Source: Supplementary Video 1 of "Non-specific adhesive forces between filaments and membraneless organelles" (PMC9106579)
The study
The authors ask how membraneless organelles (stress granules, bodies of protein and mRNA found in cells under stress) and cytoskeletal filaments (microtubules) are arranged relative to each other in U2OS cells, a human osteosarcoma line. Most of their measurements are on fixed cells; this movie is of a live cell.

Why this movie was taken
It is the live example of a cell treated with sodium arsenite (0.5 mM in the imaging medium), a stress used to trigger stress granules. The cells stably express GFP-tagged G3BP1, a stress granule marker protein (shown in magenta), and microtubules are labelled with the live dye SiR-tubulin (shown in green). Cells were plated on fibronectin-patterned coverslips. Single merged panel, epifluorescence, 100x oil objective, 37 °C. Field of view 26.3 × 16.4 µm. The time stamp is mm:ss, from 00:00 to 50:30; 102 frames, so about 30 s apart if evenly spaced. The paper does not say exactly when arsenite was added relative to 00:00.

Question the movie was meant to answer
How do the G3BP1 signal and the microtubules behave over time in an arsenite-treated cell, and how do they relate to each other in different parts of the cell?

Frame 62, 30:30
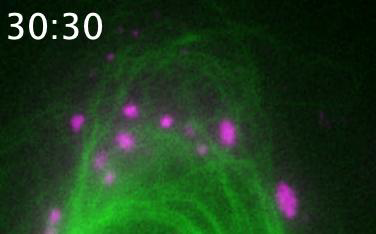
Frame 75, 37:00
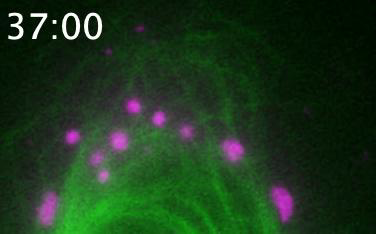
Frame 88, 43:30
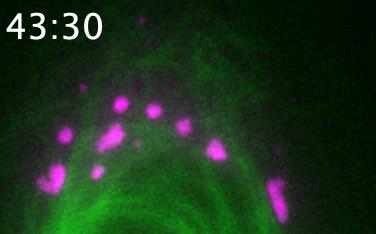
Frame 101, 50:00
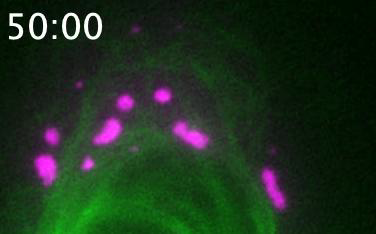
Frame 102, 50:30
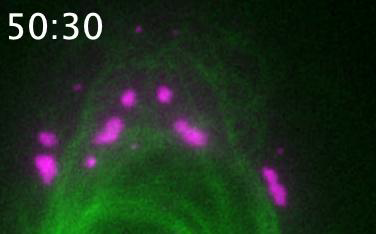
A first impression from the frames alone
Granule long axes become tangential to the dome on both sides, while apex granules stay round. Frames: by 43:30-50:30 the right flank rod, the row product on one shoulder and the last fusion product on the other shoulder are each elongated parallel to the local edge of the dense array, giving mirror-image tilts; the left flank granule also lies parallel to its edge at 37:00-41:30. The distal apex granules remain nearly round. The notes describe flank alignment but not this pattern around the whole dome. Inference: granule shape may report a local stress or confinement field, such as a slit between the nuclear dome and side bundles, squeezing by the advancing nucleus, or adhesion to curved microtubules. End-to-end fusion along the rim explains part of it, but the row product keeps its tilt about 11 minutes after contact.

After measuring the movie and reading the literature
Fused stress granules stay stretched along their rim
In one arsenite-stressed cell, two of the four large granules beside the nucleus end up clearly elongated parallel to its edge, mostly because granules lined up along the rim fuse end to end, while small granules look almost round wherever they sit.

Stress granules are liquid-like and, left alone, should be round. The first reader saw that late in this movie the larger ones lay parallel to the nuclear dome on both sides, with round ones at the apex, and suggested that shape reports a local stress or confinement field.

What cannot be tested comes first. There is one cell and no second movie, no nocodazole or myosin inhibition in live cells, and no depth. The one internal test of a microtubule cause for persistence came out against it.

The pattern is half there. Two of four large granules, right flank (aspect ratio 3.6, 13 degrees from the tangent) and left shoulder (1.9, 5 degrees), are clearly tangential. The left flank is so only until about frame 92. The right shoulder points well off the tangent until about frame 89 and is strongly elongated only at its final fusion. The apex granules are round, but so are two granules of the same size elsewhere, so the apex is not special.

In both shoulder fusions the product kept the line along which its partners had approached: 136-146 degrees before and 132-146 after on the left, about 30 degrees before and after on the right. That explains the mirror-image tilts.

Fusion alone leaves some loose ends. The right shoulder lengthened toward the rim before contact, and the left shoulder stopped rounding at about 1.9 for eleven minutes. Of seven episodes, three rounded quickly, one took 8.5 minutes, two stayed elongated for 9-11 minutes, and one was cut by the end of the movie. The slow ones are all the largest. An old granule could still round at 33-37 minutes, so general hardening is unlikely.

Elongated granules lie a median 11 degrees from local microtubules and 15 from the nuclear tangent. Where the two differ microtubules do better, mainly in one granule, but the left shoulder, its partner and left flank fit the tangent better. The left shoulder stalled among poorly aligned microtubules, while others rounded among better aligned ones. Alignment is seen; that microtubules hold the shape is not shown.

The paper already reports that elongated granules match elongated microtubule gaps and that larger granules are more elongated (Fig. 3, Fig. S1h), and uses this movie to say that high aspect ratios relax. It does not plot orientation or individual shape histories. Nonspherical stress granules are also known. What is left is a small, ordinary result: fusion along the rim largely explains the pattern, and some of the largest granules in this cell did not round within the movie.

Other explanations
A. Fusion memory alone with no held field, contained in the best explanation, about 35%.
Against: left shoulder AR fell to about 1.7 (frames 91-92) and returned to 1.8-2.0 without a visible new fusion; the right shoulder lengthened and turned toward the rim and its partner before contact (AR 1.22 +/- 0.12 in frames 83-88, 1.56 +/- 0.10 in frames 89-96, area 1.2 um2); the same granule reached AR 2.1 at frame 66 with no obvious partner.

B. Fusion plus local microtubules, about 45%. For and against as above.

C. Nuclear-edge stress or squeezing by an advancing nucleus, about 10%.
For: right flank, left shoulder, its partner and the small left inner granule are tangential; the left shoulder fits the tangent (4 deg) better than microtubules (9 deg).
Against: fitted nuclear apex stays at y = 161-167 px in frames 41-101, no steady advance; right shoulder points well off the tangent in frames 59-88.

D. Hardening with age, about 5%.
For: the slow rounding is late, and age and size rise together.
Against: right shoulder lost AR 2.1 at 33-37 min; left flank remodels from rod to hook to blob.

E. Optical artefact, under 5%. Mirror-image tilts exclude one astigmatic axis; focus does not explain AR.

Packing: nearest-neighbour axes are only modestly tangential (median 29 deg, 52% below 30 deg).

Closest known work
Nearest: PMC9106579 (source; opened): same cell type, stress and movie; elongated granules conform to microtubule gaps, larger are more elongated, high AR can relax. Left as new: angle to nucleus and filaments, fusion-axis memory, and unequal rounding among granules of one cell.

PMC10191439 (opened, passages): live arsenite stress granules have irregular nonspherical base shapes, larger and more elongated with time; it suggests interface mechanics. No orientation or microtubule analysis in the passages read. It offers another reason for persistent elongation that this movie cannot exclude.

PMC3132543 (review; opened, passages): stress granules move along microtubules to the perinuclear region and need them for coalescence. No shape or orientation in the passages read.

PMC13308056 (search abstract only): condensates bundle microtubules by capillary forces in vitro.

PMC7733666 was not available. Nine searches found no report of stress-granule axes tangential to the nucleus.

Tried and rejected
- 'Granules beside well-aligned microtubules stay elongated, others round': tested per episode and not supported (stalled at coherence 0.29, rounded at 0.43 and 0.53). Dropped from the claim. With 9 granules the partial rank correlations (coherence given area 0.64, area given coherence 0.80) do not settle it.
- Nucleus advancing and squeezing: no steady motion of the fitted apex.
- Focus wobble as source of AR.
- First structure tensor, without high-pass or granule masking, could be driven by the dome edge and gave an odd reading at one test point; replaced after the plain high-passed version recovered synthetic gratings to about 2 deg. The masked version was not itself tested on gratings.
- Apex position as cause of roundness: same-size granules elsewhere are as round.
- Whole-rim symmetry: fails for right shoulder before frame 89 and left flank after about frame 95.
- Rotation nulls (tangent p 0.002, microtubules p < 0.0002; 12 units from 6 granules) are post hoc on one cell and both pass, so they do not choose between causes.

